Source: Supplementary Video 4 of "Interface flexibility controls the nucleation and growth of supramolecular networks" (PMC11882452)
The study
The authors build three-armed DNA tiles (three-point stars, 3PS) whose blunt arm ends can bind each other by weak base stacking. They vary arm length (short, 2 helical turns; long, 2.5 turns) and terminal bases (TATA, GCTA or GCGC), and study how the tiles assemble on a surface. This is a cell-free system of synthetic DNA.

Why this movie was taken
It is one of six high-speed atomic force microscopy (AFM) recordings, one per tile design, made to watch assembly from the moment of injection. This one shows the long tile with GCTA ends, about 3.8 nM, on mica in liquid. Single panel, no fluorescent marker: colour is height, darkest being background at 0 nm and brightest DNA at about 2 nm. The paper gives about 0.4 frames per second (256 lines at 100 Hz). The file repeats frames (1480). No clock or scale bar is visible in the two frames checked; scale and exact duration are unsure.

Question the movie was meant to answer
What appears on the surface after the tiles are injected, and how does its arrangement change over time?

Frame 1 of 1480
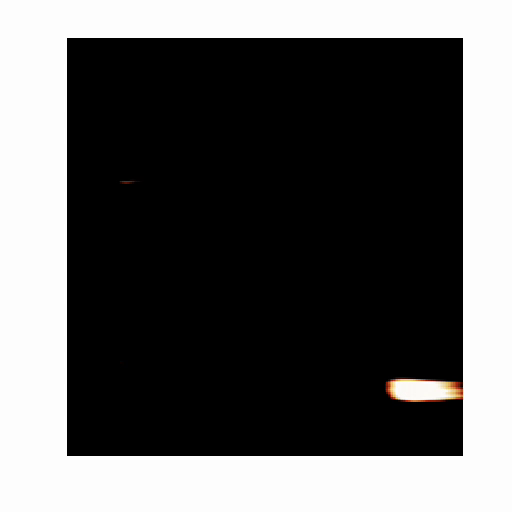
The system is a set of synthetic DNA tiles on mica. Each three-point star folds from short strands into three arms joined at a flexible centre, and each arm is two side-by-side helices ending in blunt base pairs. In related work on blunt-ended three-point stars, divalent cations bridge the negatively charged DNA to negatively charged mica, and the strength of that hold sets how readily tiles rearrange [PMC11533158]. When two arm ends meet, their terminal bases can stack. Each contact is weak and reversible, so tiles can join, separate and try again, and lasting structures need several contacts to act together. Three arms per tile could support branched networks or closed rings, with six-membered rings favoured by roughly 120-degree arms. The GCTA ends should stack with a strength between TATA and GCGC, and the movie tests what order this long-armed tile reaches.

At present no three-armed outline or network is resolved, but this view cannot show whether the mica is bare. The tall object at the edge saturates the 2 nm scale and is drawn out along the scan lines, so it is probably an aggregate or contaminant. So tall an object can push flat DNA below the zero of the height scale: in the recording of the short GCTA tile, DNA disappears while such an object is in view and returns as ready-made rings. The start of assembly therefore cannot be read from this frame.

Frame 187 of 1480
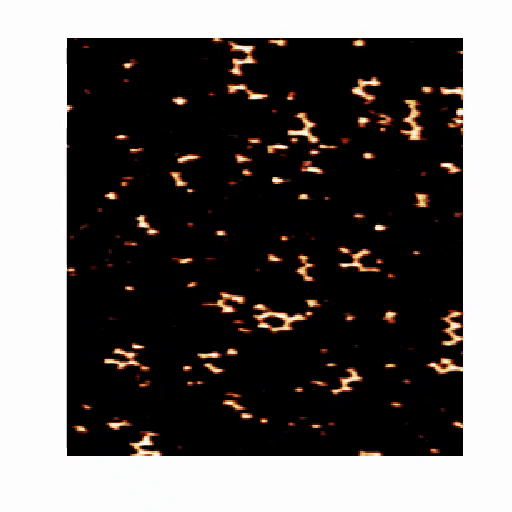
The DNA tiles are on the mica and are now joining into small branched clusters. Spots and short bent chains already cover the surface in the second scan, about 2.5 seconds after the opening view. Landing itself was therefore not recorded, and the empty opening view was probably masked by its tall object. Since then the DNA-covered area has grown by about half, from roughly 3% to 4%, so tiles are probably still arriving from solution. Connectivity has grown too, from mostly spots and short pieces to multi-armed chains and a closed, roughly six-sided ring with free arms pointing outward. This suggests adsorbed tiles are also sliding, meeting and stacking end to end.

Binding looks reversible or at least mobile. Larger clusters can be followed for several scans, but their outlines keep changing, and an earlier ring near the lower edge is not recognisable now, though drift carried it to the edge of the view. The many small spots and streaks are probably single tiles moving faster than the tip can trace them, whereas joined tiles hold still enough to show their arms. A closed ring probably lasts longer because each member is held by two neighbours.

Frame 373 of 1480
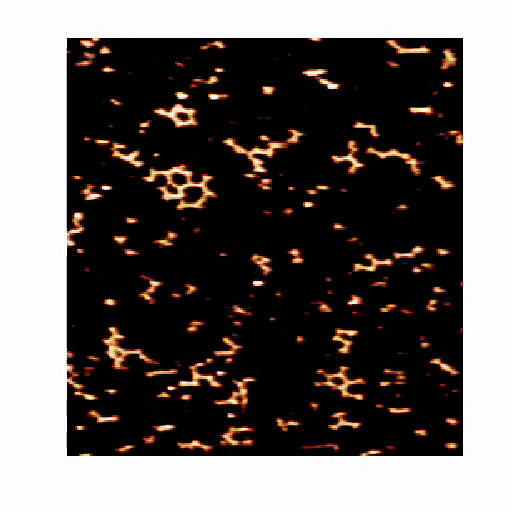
The tiles are now building clusters in which rings share edges, though the joints are still being remade. The DNA-covered area has risen by about half again, to roughly 6%, and more tiles sit in branched chains. The largest cluster holds neighbouring closed rings of unequal size, and a separate small ring, apparently five-sided, carries an outward arm. Rings both smaller and larger than the ideal six suggest that the flexible centres and arms bend enough for a chain to close with whatever tiles are at hand. In colloidal particles with three binding patches, five-membered rings likewise form early for kinetic reasons [PMC10024684].

Closure is not final. The earlier six-sided ring lasted only another 10–15 seconds before its tiles rearranged and scattered. About a third of the way through the interval a tall object at the edge blanked one scan and the scanned area then moved by about half its width, so clusters before and after cannot all be matched. In what is probably the precursor of the large cluster, a wide ring closed, gave way to an open branched form, and was followed by the present fused rings. A ringed cluster lower down stayed in roughly the same area while its outline changed. This supports reversible stacking, with neighbouring contacts probably keeping tiles close enough to rebind. Many small fragments remain, and no regular lattice has formed.

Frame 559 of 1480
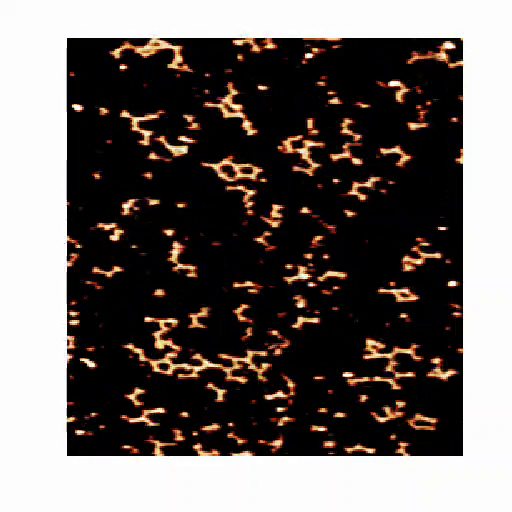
The tiles are gathering into larger networks, but a bigger cluster is not yet a safer one. More arms are now joined, and the longest assembly, low in the field, links a small ring to a chain of branched tiles. The DNA-covered area has risen by about a quarter, to nearly 8%, so tiles are probably still landing. Growth therefore probably depends both on new tiles and on keeping joints closed.

The fused rings of the previous view opened within several seconds into a branched chain around a single ring. Tiles there closed a compact group of two or three rings again, about half a minute later, which also opened. What is probably the same region then spread, broke into curved fragments, formed another compact multi-ring cluster and now holds only two edge-sharing rings beside a loose chain, though tile identity is uncertain. Lower right, a ringed cluster grew by adding branches, then also became more open. At the stated scan rate such changes take tens of seconds or less. Most tiles still sit at an edge with an unpaired arm, so losing one or two stacks can probably open a ring. No lattice has nucleated.

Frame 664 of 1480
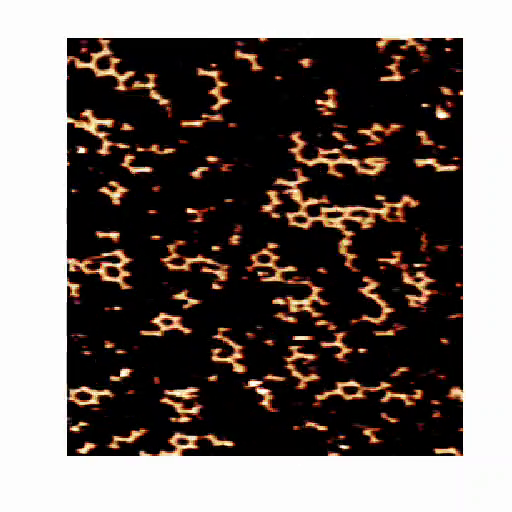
The tiles are now building networks whose backbones can outlast their individual rings. After the earlier central ring pair opened, what is probably its remnant extended into a diagonal branched chain that stayed traceable, with brief breaks, for roughly 60 seconds at the stated scan rate. Loops at its end closed and opened repeatedly, while farther along the same chain tiles built a row and then a compact group of edge-sharing rings. This qualifies the last note: large assemblies still rearrange, but some now keep their overall connectivity.

The current field holds a larger cluster with about four adjoining rings, several isolated rings with outward arms, and fewer small fragments, so loose tiles have probably been incorporated. The DNA-covered area also kept rising. The layout changed abruptly just before this view because the scanned area shifted, after a tall object at the corner had faded the image, so the diagonal chain has largely been carried out of view and its absence is not evidence of breakup. A shared edge probably helps by giving its tiles three stacked arms. Rings remain unequal and open branches common, with no regular lattice.

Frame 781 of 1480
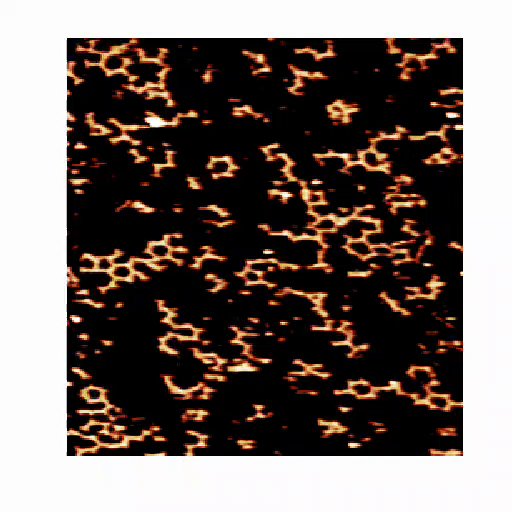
The tiles now form small patches of edge-sharing rings, some of which persist while others grow and come apart. The row of adjoining rings right of centre broke into separate pieces early in this interval. Tiles in about the same area then regrouped through open branches into a compact, honeycomb-like patch of about half a dozen rings, the most ordered cluster so far. That patch has since loosened, leaving a few rings along long open branches. The whole cycle took roughly 100 seconds at the stated scan rate, so local order can form but is not yet locked in.

By contrast, a fused ring cluster at the left edge stayed recognisable throughout and gained a neighbouring ring to its right. The upper-left ring also persisted as adjoining loops formed around it. Survival therefore depends on more than ring number; perhaps local mica adhesion or ring strain also matters. Unequal rings and unpaired outer arms probably keep a regular lattice from spreading.

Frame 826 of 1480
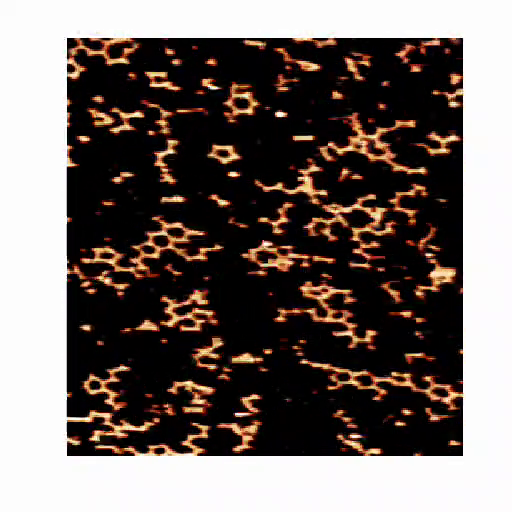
The tiles are now sorting into long-lived rings and a surrounding pool that keeps rearranging. The fused cluster at left keeps its place and has gained edge-sharing rings at its right end, where one clear ring has become a short diagonal row of about three. Just above it, a small, apparently five-sided ring first had a gap, closed, distorted briefly and closed again, holding its position for roughly 40 seconds at the stated scan rate. A lone, non-ideal ring can therefore also last, probably because a broken stack leaves its two ends close enough to rejoin.

Elsewhere, turnover continues. The network right of centre formed a compact patch of rings, opened into branches and has only partly re-closed. Below the left cluster, tiles alternated between open chains and single rings before reaching the present multi-ring clump. At lower right, separate rings are now linked in a row. Total DNA changed little, so the system is mainly reshuffling bonds among tiles already adsorbed, still without a lattice.

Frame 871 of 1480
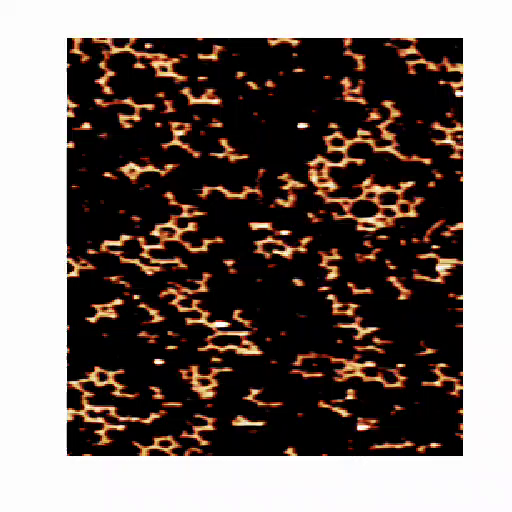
The tiles are trading closed rings between regions: the right-hand network is consolidating while clusters that looked durable come apart. Right of centre, loops opened and closed for the first half of the interval until tiles completed a wide ring, which has now held for roughly 20 seconds at the stated scan rate. Its neighbours kept rearranging, and it now borders several smaller closed rings. This suggests that a persistent ring can act as a scaffold, offering outward arms where passing tiles can close the next loop.

The last note's sorting into long-lived rings and a mobile pool was too firm. The lone five-sided ring crumpled, passed through compact shapes including a four-sided loop, and is now an open branch. The six-sided ring above it opened, a ring reappeared nearby, and that is now gone too. The left cluster kept its place but lost most of its ring row. Rings without enough shared edges are probably only temporarily trapped. Overall DNA coverage looks similar, so bond exchange still dominates, without a lattice.

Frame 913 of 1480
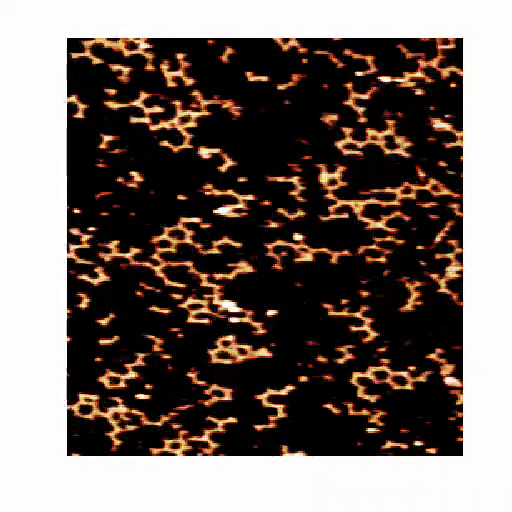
The tiles are again moving order from one region to another: the right-hand network loosens while the left-centre one knits together. The wide ring on the right stayed closed for roughly the first half of this interval, then opened as its smaller neighbours unravelled. Its tiles now lie mostly in long branched chains, though the arm chain along its left side kept roughly its place. The scaffold idea in the last note therefore needs limiting: this ring did not secure the loops around it, and the connected backbone outlasted it.

At left-centre, tiles repeatedly opened and re-closed loops in about the same place, and now hold two adjoining rings above a larger, irregular loop. Lower right, tiles have formed a short row of rings. By contrast, an isolated ring and a small four-sided loop near the middle each appeared and were gone within several seconds, probably because no shared edges held them. DNA coverage looks similar, so stacking exchange still dominates, without a lattice.

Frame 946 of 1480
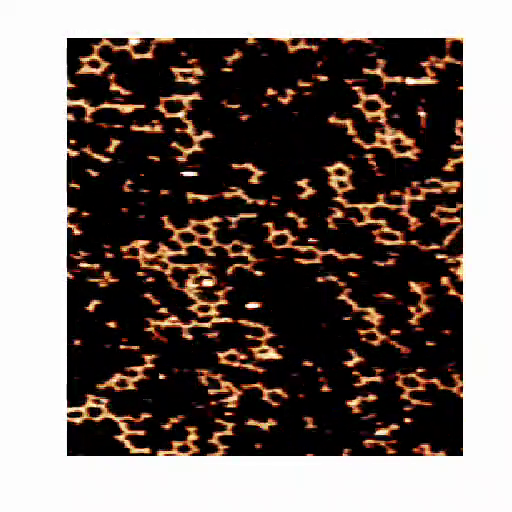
The tiles are extending order at left-centre, where an edge-sharing ring pair appears to act as a local seed. Its rings opened into branches early in the interval, re-closed in about the same place and then held for most of the remaining 15–20 seconds at the stated scan rate. The large loop beneath them kept changing shape. Tiles have now closed at least one more loop against the pair, making a small honeycomb-like patch, and a nearby curved chain has closed into a separate, roughly six-sided ring. Shared edges probably hold tiles in place long enough for the next loop to close, although this patch is too young to call stable.

Elsewhere, rings are lost as well as gained. The lower-right row has come apart, leaving one clear ring among fragments. In the right-hand network, loops formed again and then reopened, while two small stacked rings formed at its upper left edge. Overall coverage looks similar, so bond exchange among adsorbed tiles probably still dominates, with no extended lattice.

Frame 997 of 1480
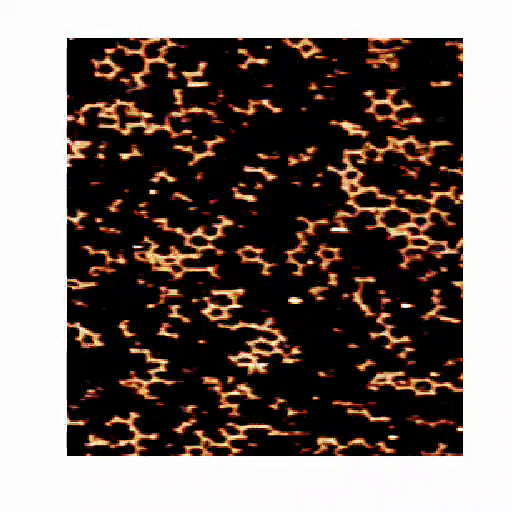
The tiles are now consolidating the right-hand network, which spreads from the two small stacked rings noted last time. That pair stayed recognisable in about the same place over the interval, roughly 40 seconds at the stated scan rate. The tiles below it rearranged from open branches into a run of edge-sharing loops, some small and some wide, while a chain above now links the pair to the upper rings. Stacks at several shared edges probably hold tiles in place while new loops close.

The left-centre patch did not grow as its suggested role as a seed implied: its rings opened and re-closed, leaving about one clear ring above a tangled chain. The chain from there to the lower ring briefly enclosed a large loop, then broke. Farther down, tiles turned a curved chain into a compact group of rings, while the lower-left ring pair opened into branches. DNA coverage changed little, so tiles are still mainly exchanging partners, and unequal loops leave the network short of a regular lattice.

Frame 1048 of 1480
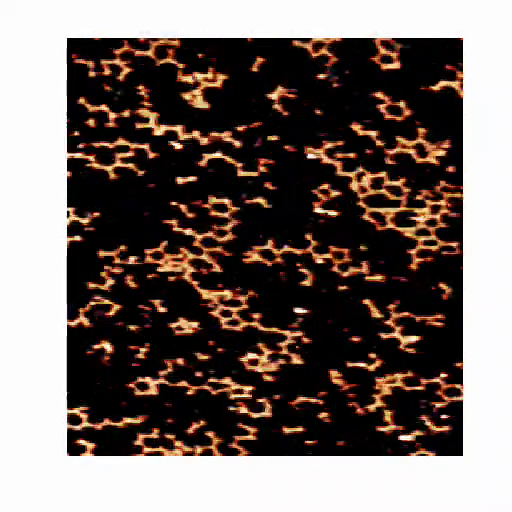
The tiles are linking separate clusters into longer chains faster than they can keep new rings closed. At left-centre, one ring lasted about 15 seconds at the stated scan rate and opened. Tiles there then closed two adjoining rings, then a short diagonal row of about three, which has since opened into a curved chain above the tangle. Farther up, an edge-sharing patch formed early and was lost within several seconds. Meanwhile a diagonal chain now joins the left-centre tangle to the ring group below. Chains probably outlast loops because bending at flexible centres lets a loop open without severing every connection.

The right-hand network kept its place, with loops deforming and closing again, although its link to the upper rings now looks broken. Above it, a roughly six-sided ring stayed recognisable for about 40 seconds. For the first 30 seconds or so it shared an edge with a smaller ring that opened and re-closed several times. That neighbour is now gone, leaving a lone ring with few outward arms for about the last 10 seconds. The shared edge may have helped it persist, and low strain in a near-ideal ring may also matter. DNA coverage looks similar, with no lattice.

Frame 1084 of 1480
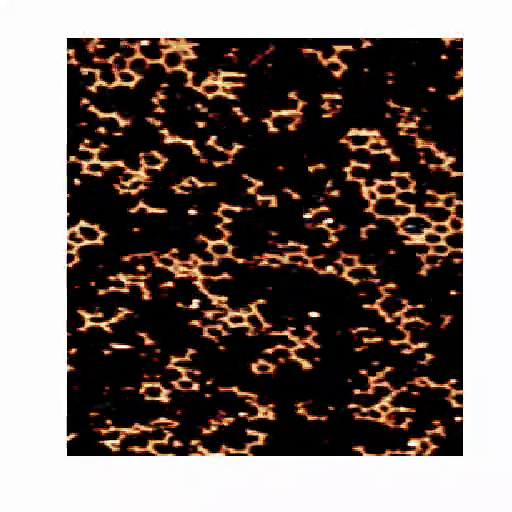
The tiles are consolidating into edge-sharing ring patches at two sites, while rings without such neighbours turn over quickly. The right-hand network has kept its place for the roughly 30 seconds since the last view (at the stated scan rate). Its tiles now form a connected honeycomb of about eight to ten rings, still uneven: small rings sit beside wide, oval loops, one of which has stayed in place for much of the interval. At the upper left edge, tiles have closed a row of adjoining rings where one clear ring stood before. Tiles inside such patches can stack all three arms, so one broken contact is probably re-made before its tile escapes, and even an oversized loop can last when its neighbours hold it.

The six-sided ring above the network, already without its edge-sharing neighbour, opened within about 10 seconds and was lost, so low strain alone did not keep it closed. Another lone ring, near the top centre, lasted only about 5–10 seconds. At left-centre, a ladder of small rings formed and then unravelled, leaving one ring with a chain attached. Coverage looks similar, so exchange continues; the honeycomb is local, with uneven rings and open edges.

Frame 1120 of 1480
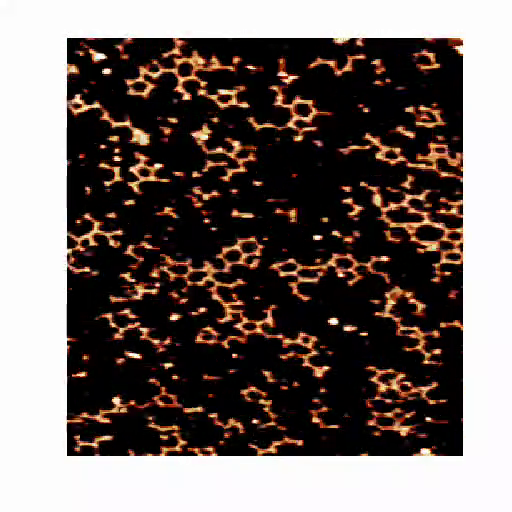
The tiles are losing connections across much of the field, and the right-hand honeycomb is wearing back from its free edge. Its interior, including the wide oval loop, stayed connected for most of these roughly 30 seconds (at the stated scan rate). Tiles along its upper-left margin have since come apart into fragments. This limits the last note: three-arm stacking may protect interior tiles, but margin tiles with unpaired arms can still leave. Fewer closed rings are visible than in the last view, and small fragments hold a larger share of the DNA, about 30% against 20%. DNA coverage also looks somewhat lower. Fainter imaging could hide some thin joints, so only part of this loss may be real.

Near the top centre, tiles in a curved chain closed into an elongated, oversized ring, which was soon replaced by a more compact, roughly six-sided ring with chains attached. Probably a tile was lost or exchanged, relieving poor geometry, though identity is uncertain. The upper-left ring row opened and re-closed in about the same place, and left-centre tiles rebuilt adjoining rings, while the left-edge ring pair opened into branches. No extended lattice is present.

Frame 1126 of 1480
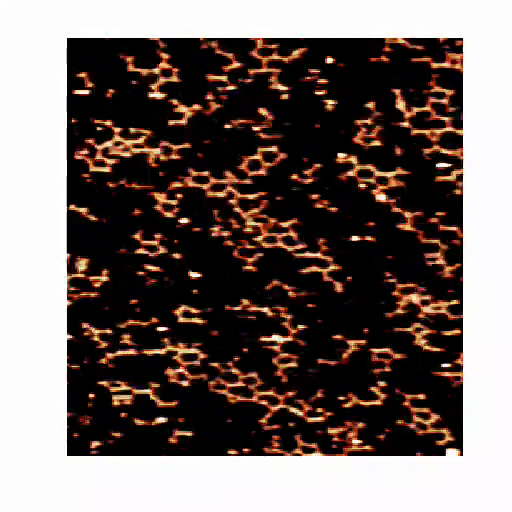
Over about 5 seconds at the stated scan rate, the tiles kept much of their connectivity. The apparent wholesale change comes mostly from a shift of the scanned area, which carried known clusters upward and slightly rightward, so clusters missing from the top are not evidence of breakup.

Matching clusters across the shift, the left-centre ring pair survives after its outer ring thinned and partly opened, then closed again. Along the chain below it, tiles closed a second ring beside the first. The left-edge pair, last noted as open branches, has become a compact knot of small loops joined to a neighbouring ring. The middle ring row lost its left half to fragments, while its right half kept adjoining rings. Shared edges probably again favour quick re-closure.

The newly exposed lower area already holds a diagonal row of edge-sharing rings among chains and fragments. Similar order there suggests the networks are not simply produced by repeated tip scanning, though that area may have been scanned before.

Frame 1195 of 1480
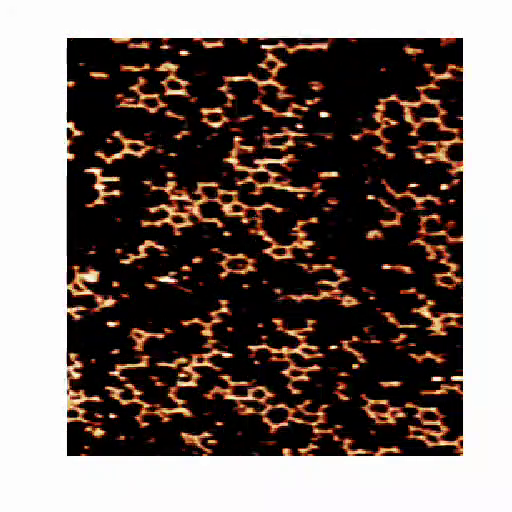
The tiles are rebuilding rings along a backbone that outlasts them. Over roughly 55–60 seconds at the stated scan rate, the left-centre chain stayed traceable while its loops turned over. Its upper ring pair held or re-closed for most of that time, then gave way to a ladder of partly open loops. A tall object, perhaps an aggregate or piled-up tiles, appeared on the lower pair about halfway through, but the pair was still there once it cleared. The pair opened only some 10–20 seconds later, closing once more before it was lost, so the object did not break it at once. One ring remains there on a long, open chain. Beside it, a separate six-sided ring with outward arms has formed, too recently to judge its stability.

The left-edge knot unravelled to about one ring with branches, so its shared edges did not secure it as the last note suggested. The lower diagonal row first gained rings, then opened, leaving two clear ones. By contrast, the right-hand honeycomb kept its core and gained a wide loop at its left margin, so edge tiles can be added as well as lost. Coverage looks similar, still without an extended lattice.

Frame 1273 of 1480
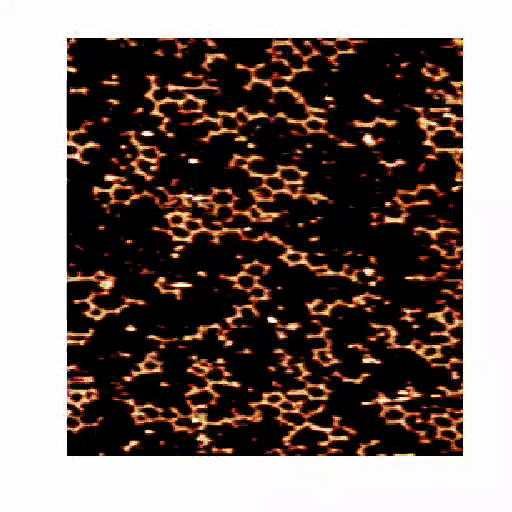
The tiles are again building ordered patches and losing parts of them, and the isolated six-sided ring has become a growth site. Over roughly 65 seconds at the stated scan rate, a ring at that site shrank or lost a member, opened, and closed again. Tiles then added loops against it, giving a short stack of about three edge-sharing rings joined to the chain below. The site, more than any one set of tiles, probably persisted, since identity cannot be followed.

At left-centre, the ladder filled into a broad patch of adjoining rings, then partly separated into an upper ring group and a lower chain. The lower diagonal row followed a similar course: its two rings grew into a compact patch that held for perhaps 20–30 seconds before its edges opened. The right-hand honeycomb lost the wide loop it had gained, although drift has also moved its core nearer the edge of view. Coverage looks similar, so weak stacks still exchange, without a field-wide lattice.

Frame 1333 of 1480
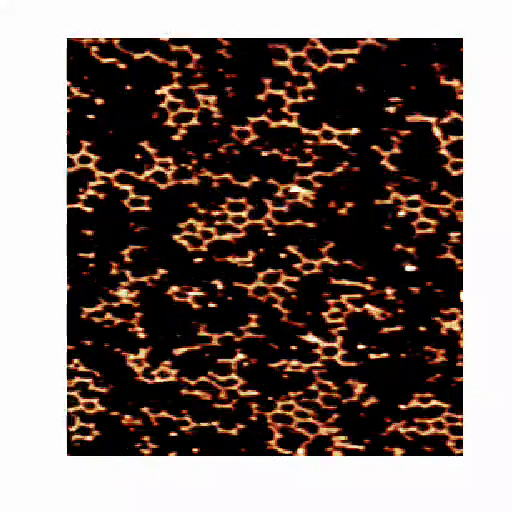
The tiles are holding two compact ring groups while the chains linking them come apart, reversing the earlier pattern in which backbones outlasted rings. At left-centre, a knot of small edge-sharing rings stayed recognisable for roughly 50 seconds at the stated scan rate, as did a ring beside it. The knot now has about four loops, and the neighbour has become a stacked pair. Tiles there probably re-make broken stacks before escaping, whereas a chain can be severed by one lost contact: the long chain below has broken up.

The growth site beneath also persisted, expanding to a cluster of several rings before opening to about two. Just right of the knot, tiles enlarged a ring patch, then lost most of it to branches. A tall object settled there afterwards, when the patch was already opening, so it probably did not start the loss. Near the top, a ladder filled into a patch, opened, re-formed and loosened again. Coverage looks similar, so order remains local and reversible.

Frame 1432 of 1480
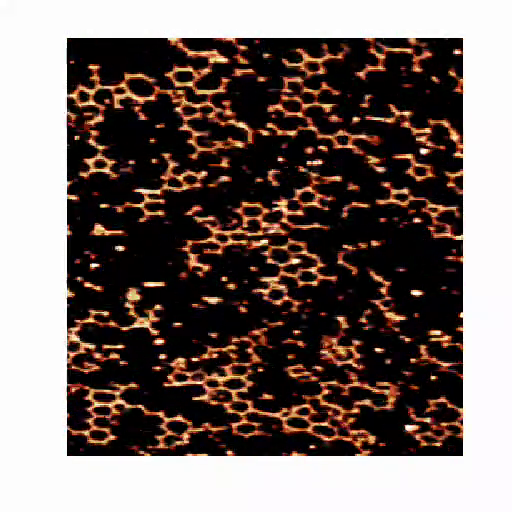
The tiles are joining neighbouring ring groups into larger edge-sharing networks, so last time's loss of linking chains was temporary. Over roughly 80 seconds at the stated scan rate, the left-centre knot stayed compact for about half the interval, then spread into a branched run with small loops, now tied to the ring group beside it. Tiles there probably traded strained small-loop contacts for links to neighbours.

The growth site beneath held as a ring pair for much of this time, then gained rings late. It now reaches up towards that same group, making a nearly continuous network across the centre.

Lower down, tiles closed a wide, uneven loop while a tall object lay beside it, so the object did not prevent stacking there. The object disappeared, the loop broke up, and a patch of small rings followed, now chained to the lower-right network. At lower left, tiles stacked a short column of rings. Coverage looks similar or slightly higher; uneven loops and wide gaps still prevent a regular lattice.

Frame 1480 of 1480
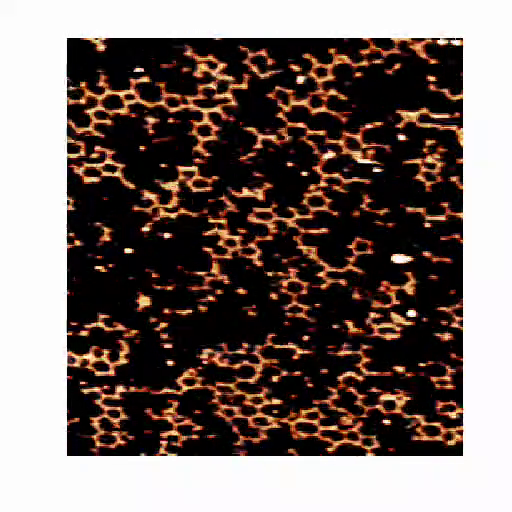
The tiles end the recording still exchanging partners: local rings can last, but joined networks remain easy to open. Over roughly 40 seconds at the stated scan rate, one ring near the centre stayed recognisable or quickly re-closed. Its connection to the upper patch became a run of small loops, broke, and has now re-formed through uneven loops. That upper patch gathered into several edge-sharing rings, held for part of the interval, then loosened. The nearly continuous central network also opened, leaving branched chains and two small rings below.

Elsewhere, tiles extended the upper-left ring row toward the centre, and the ring beneath it, apparently alone before, now has a neighbour. The lower-left column and lower-right ring row kept their places with altered loops. DNA coverage and the number of closed rings rose slightly, to about their highest so far, and eased in the last scans. Weak stacking probably lets tiles find multi-contact arrangements without fixing them. From scattered spots and short chains, this tile has reached a dynamic, uneven ring network rather than an extended lattice, although the recording cannot show whether longer waiting would order it further.

